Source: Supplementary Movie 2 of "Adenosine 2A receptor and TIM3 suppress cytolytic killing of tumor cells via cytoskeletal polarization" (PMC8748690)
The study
The authors work with mouse CD8+ cytotoxic T cells carrying the CL4 T cell receptor, which recognises a peptide from influenza hemagglutinin (HA), and with Renca mouse renal carcinoma cells as their targets. They ask whether the adenosine 2A receptor and the inhibitory receptor TIM3 affect how these T cells behave towards tumour cells, in mice, in tumour spheroids and in isolated cell pairs.

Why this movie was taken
It is a second example for the part of the work on T cell shape during contact with a target. T cells were placed with Renca cells pulsed with HA peptide in a glass-bottomed plate at 37 °C and filmed in bright-field differential interference contrast (DIC, grey, no fluorescent marker shown) with a 40x objective. It is a single small cropped view. Images were acquired every 10 s for 15 min, but the interval between the movie's frames is not stated, and no clock or scale bar is given. Whether this T cell was isolated from a tumour or grown in vitro, and any treatment, is not stated for this file.

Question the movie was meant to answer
How do the T cell's outline and membrane protrusions behave, relative to the target cell, over time?

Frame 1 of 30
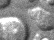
A CD8+ killer T cell is shown here beside its potential target, apparently before the two have coupled. The larger, smooth, rounded cell with granular cytoplasm is probably the Renca carcinoma cell. The smaller, angular cell beside it is probably the CL4 T cell, though with no marker both identities rest on size and shape. Clear medium still separates them, so no synapse is evident in this focal plane.

The T cell is not a resting sphere: its outline is drawn out into corners and a thin ridge on the side nearer the target, while its lower border is smoothly curved. Its far end runs out of the view, so its full shape and rear cannot be judged. The corners suggest actin-driven lamellipodia at a leading edge, but one frame cannot show which way it is moving.

In other work, CL4 receptors that bind HA peptide on MHC class I trigger signalling that drives actin polymerisation at the contact. The T cell spreads over the target, stabilises the interface and directs lytic granules into it. In other killer T cells, early lamellae pointing away from the interface, and sliding over the target, mark a poorly maintained couple (PMC12207883).

The experiment therefore asks whether the T cell makes contact, spreads and holds its shape, or keeps extending off-target protrusions. DIC reports shape only, not receptor signalling or killing.

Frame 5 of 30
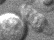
The T cell has polarised toward the tumour cell and reached it, apparently making first contact. Nothing changes in frame 2, which repeats frame 1. By frame 3 the T cell shows a more compact shape with a short tip facing the target, although its far end is still out of view, and by frame 4 it has pushed out a broad lobe that bridges most of the gap. By frame 5 this lobe has become a thin, ruffled sheet near the target's shoulder, with the thicker, granular cell body behind a slight waist and a faint, flat skirt trailing at the rear. This supports reading the drawn-out side in frame 1 as the front.

Branched actin growth probably drives the sheet, while myosin contraction may bring up the rear. The base of the sheet lies against the target, but most of it extends past the shoulder into open medium, so the T cell has not yet committed its whole front to an interface. This could be early scanning or weak coupling; it is too soon to tell, and overlap in depth could mimic contact.

The target stays rounded and intact. Its granules shift, but focus change or rotation could explain that.

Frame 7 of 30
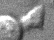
The T cell stays beside the tumour cell but does not settle into a broad, stable interface; instead it rebuilds its whole outline twice. By frame 6 it has pulled in the ruffled sheet, leaving a smooth, domed front that nears the target only at one lower corner, while the rear tapers into a tail pointing away. By frame 7 the dome has collapsed into a wedge: a blunt end faces the target, perhaps with a slightly wider contact, and two sharp corners project from the far side.

This favours the weak or searching contact raised earlier, since the first sheet did not persist. Rapid actin turnover with myosin contraction probably drives the reshaping. The rear corners could be off-target protrusions or edges still stuck to the glass as the body contracts; a focus change may exaggerate the crisper edge.

The target remains rounded, with no blebbing, so there is no visible sign of killing.

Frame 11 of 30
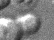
The T cell has now coupled to the tumour cell and holds the contact, which revises the earlier leaning toward a purely searching encounter. The switch is quick: by frame 8 the upper rear corner is gone, the lower one is reduced to a small blunt point, and the T cell's lower border runs almost continuously into the target's, where a narrower meeting point had been. In frame 9 that last point is gone too, and through frames 9 and 10 the body shortens from an elongated oval into a rounder shape pressed against the target's flank, with no clear protrusion pointing away. Both cells' borders are softer than in frame 7, a loss of focus that could hide thin lamellae.

This fits antigen recognition: in other work, migratory T cells that meet antigen-presenting cells arrest and form an adhesive synapse (PMC7049817), and converting a first touch into a contact about as wide as the T cell is an active, F-actin-dependent step (PMC12207883). The rear probably retracts through myosin contraction. Receptor engagement itself is not visible.

The interface is still being remodelled. By frame 11 a lobe leans toward the target's shoulder, while the target's shaded border shows more clearly below it, so contact may be uneven, or the cells may overlap in depth. The target shows no clear blebbing. Other cells border the view without evident contact.

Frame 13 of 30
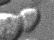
The T cell keeps its hold on the tumour cell and now spreads along it, turning an uneven contact into a longer, straighter interface. The lobe that leaned over the target's shoulder blunts by frame 12 and is drawn back into the body by frame 13. The T cell meanwhile lengthens along the target's flank, tapering to a narrow lower end. Its outer side becomes a smooth arc with no protrusion into the medium. Neighbouring cells shift the same way as the pair, so the apparent displacement is field drift, not T cell migration.

This strengthens the case for a stabilising couple. Actin growth at the contact edges probably flattens the T cell against its target, while cortical tension smooths the free side. Sharper focus in frame 13 may exaggerate how straight the border looks, and DIC cannot show whether the membranes touch along its whole length.

The target remains intact, without clear blebbing, so killing is still not evident.

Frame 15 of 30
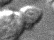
The T cell keeps its grip on the tumour cell but does not hold the flattened shape it had just taken, so the couple is persistent yet still restless. By frame 14 it has drawn up its tapered lower end and rounded out, with a small lobe pushing over the target's upper shoulder. By frame 15 that lobe has merged into the body. A short, thin, ruffled lamella now juts beyond the body at the lower edge of the contact, and the far side is drawn into a thin corner pointing into the medium.

The T cell is probably moving its actin growth from one edge of the contact to the other. The lower lamella is the first clear candidate since coupling for an off-interface lamella, because it projects past the contact into the medium beside the target; in other killer T cells, early lamellae of this kind mark a couple that is poorly maintained (PMC12207883). The outer corner may be a second one, or a part of the rear under tension. This tempers my earlier reading of steady stabilisation.

The pale seam between the cells has faded, which could mean tighter apposition, but overlap or focus would look similar. A ring-like feature inside the T cell may be the nucleus or a vacuole. The target shows no clear blebbing.

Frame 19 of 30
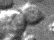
The T cell remains coupled to the tumour cell but keeps pushing out and withdrawing lamellae at the lower edge of the contact, and by frame 19 its hold looks narrower. The lamella there becomes a tip separated from the target by a narrow gap in frame 16, is rounded back into the body in frame 17, then is replaced by a longer extension beside the target's flank in frame 18. One frame later that extension is gone: the T cell is more compact, the target's shaded border runs uncovered further up, and a pointed ridge rises from the T cell's upper edge. The outer corner is not fixed either: the far side is a smooth arc in frame 16, and a corner returns in frame 17 and lasts through frame 19.

Local actin growth that is repeatedly pulled back by cortical contraction would explain this. The separated tip is probably an off-interface lamella, since it points past the contact into the medium, and the new ridge is probably another. The outer corner could be one too, or a part of the rear. All this supports a restless couple over a settled synapse. Focus change could exaggerate the narrowing.

The target's shoulder contour smooths as a small bump merges into it, but no clear blebbing appears.

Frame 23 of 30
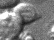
The T cell stays coupled and pushes a new lobe over the tumour cell's upper shoulder, so its front is no longer as withdrawn as at frame 19. The pointed ridge is absorbed into a smooth dome by frame 20. After little further advance in frame 21, a ruffled lobe spreads over the shoulder in frame 22 and becomes a broad, smooth front in frame 23, reaching close to the neighbouring cell above. Whether the lobe adds contact or rides above the target as another off-interface lamella cannot be told in one focal plane.

On the opposite side, the outer corner persists but swings toward the T cell's lower edge: a thin flange outside the rounded body in frame 21 becomes a ragged tail in frame 22 and a sharp one in frame 23. With front and tail opposed, the cell looks polarised as if crawling over its target, so this corner may be a trailing rear or an edge stuck to the glass rather than an active off-target protrusion. Actin growth probably drives the lobe and contraction the rear.

The target shows no clear blebbing. An irregular, granular body now lies beside its lower flank, but it has its own shaded border and is probably a separate cell.

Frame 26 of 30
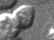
The T cell stays coupled and turns its crawling, front-and-tail shape back into a compact one, with its surface directed at the tumour cell. The tail goes stepwise: a blunt, upturned corner in frame 24, a shorter one in frame 25, then a smooth outer arc in frame 26, with only a slight point left at the upper edge. The long-lived corner was therefore not a permanent anchor to the glass; myosin contraction probably pulled it in.

The shoulder lobe does not advance further, which weakens my idea that the cell was crawling over its target. By frame 26 its rim meets the target's at a clear notch, while the T cell's lower end extends further down the flank than the slight field drift explains. The interface may thus be widening, probably through actin growth at its lower edge, though focus or overlap could contribute. Earlier reversals make it too soon to call this stable. The target still shows no clear blebbing.

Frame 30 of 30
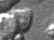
The T cell stays coupled to the end of the movie and shifts its body down the tumour cell's flank, lengthening the interface I suspected at frame 26. It does not get there smoothly: in frame 27 a blunt outer corner reappears, pointing into the medium, and it is largely withdrawn by frame 28. As the domed top flattens and sinks, the lower end extends along the target through frame 29, while the target itself stays in place. By frames 29 and 30 a small bright body lies just below the T cell's lower tip, so that end of the contact is hard to define. By frame 30 a thin ledge reaches from the flat top over the target's shoulder, toward the neighbouring cell above, which has moved closer.

Actin growth at the contact's lower edge, with cortical contraction elsewhere, probably drives this. The shift is a small fraction of the T cell's width, so it is a short slide rather than a relocation to a new site on the target. The ledge seems separated from the target by a small gap, so it may be a new off-target protrusion, although depth overlap could mimic this.

Overall, the couple persists, but its outline never settles, consistent with incomplete stabilisation. Shape alone cannot assign this to an inhibitory receptor. The target shows no clear blebbing, so killing is not evident.

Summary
A killer T cell searches with actin-driven protrusions, then couples to a target when its receptor recognises peptide on MHC. In other work, actin then spreads the T cell over the target while contraction withdraws the rear, and a well-maintained couple delays lamellae that point away from the interface and does not slide over the target (PMC12207883). Times are frame numbers, because the frame interval is not stated; frame 2 repeats frame 1.

The presumed CL4 T cell starts apart from the presumed Renca cell (frame 1). It extends a ruffled sheet to the target by frame 5, withdraws it, and becomes a wedge with two rear corners by frame 7. At frame 8 it couples, rounding up against the target by frames 9–10 and flattening along its flank by frame 13.

The couple then persists without settling. Lamellae come and go, mainly at the lower edge of the contact (frames 14–19), a lobe spreads over the shoulder opposite a sharp tail (frames 22–23), and the tail retracts (frames 24–26). The T cell finally makes a short slide down the flank and extends a thin ledge from its top (frames 27–30). The target shows no clear death.

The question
The movie answers partly. Before coupling, the T cell's outline changes wholesale and some protrusions point away from the target (frames 1–7). Coupling removes these and rounds the cell (frames 8–11), though soft focus then could hide thin lamellae, and gives a smooth outer side (frames 12–13). Protrusions resume from frame 14. The clearest off-interface lamellae are at the bottom of the contact (frames 15, 16 and perhaps 18), where the authors' description of this file also places them. Others are the upper ridge (frame 19) and possibly the outer corner or tail (frames 15, 17–25 and 27), which may instead be a trailing rear. The shoulder lobe (frames 22–23) and final ledge (frame 30) are ambiguous. Contact is therefore maintained, but shape is not. DIC cannot confirm membrane apposition, and one cell of unknown origin and treatment cannot show the effect of either receptor.

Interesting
1. The target's shoulder is smooth in frames 1 and 7 but irregular beside the T cell in frames 15, 23 and 30. The T cell may be pulling or pressing on it, or this could be early damage or a T cell protrusion lying over it. Confidence is low, because focus and orientation changed. Membrane dyes in 3D, traction measurements and a death reporter would separate these.

2. Protrusion shifts between the lower notch (frames 15–18) and upper shoulder (frames 22–23). The two edges may compete for actin regulators, leaving the synapse unsteady. Confidence is moderate for the shifts, low for the mechanism. Imaging F-actin and calcium, with and without HA peptide, would test it.

3. The outer corner appears in frame 15, is absent from the smooth arc of frame 16, returns in frame 17, then swings, sharpens into a tail and retracts in steps (frames 17–26). From frame 17 it may be a uropod that persists despite coupling, rather than a new off-target protrusion. Confidence is moderate that frames 17–25 show one structure, low that it is a uropod or the same corner as in frame 15. Labelled myosin and ezrin, plus ROCK inhibition, would help.

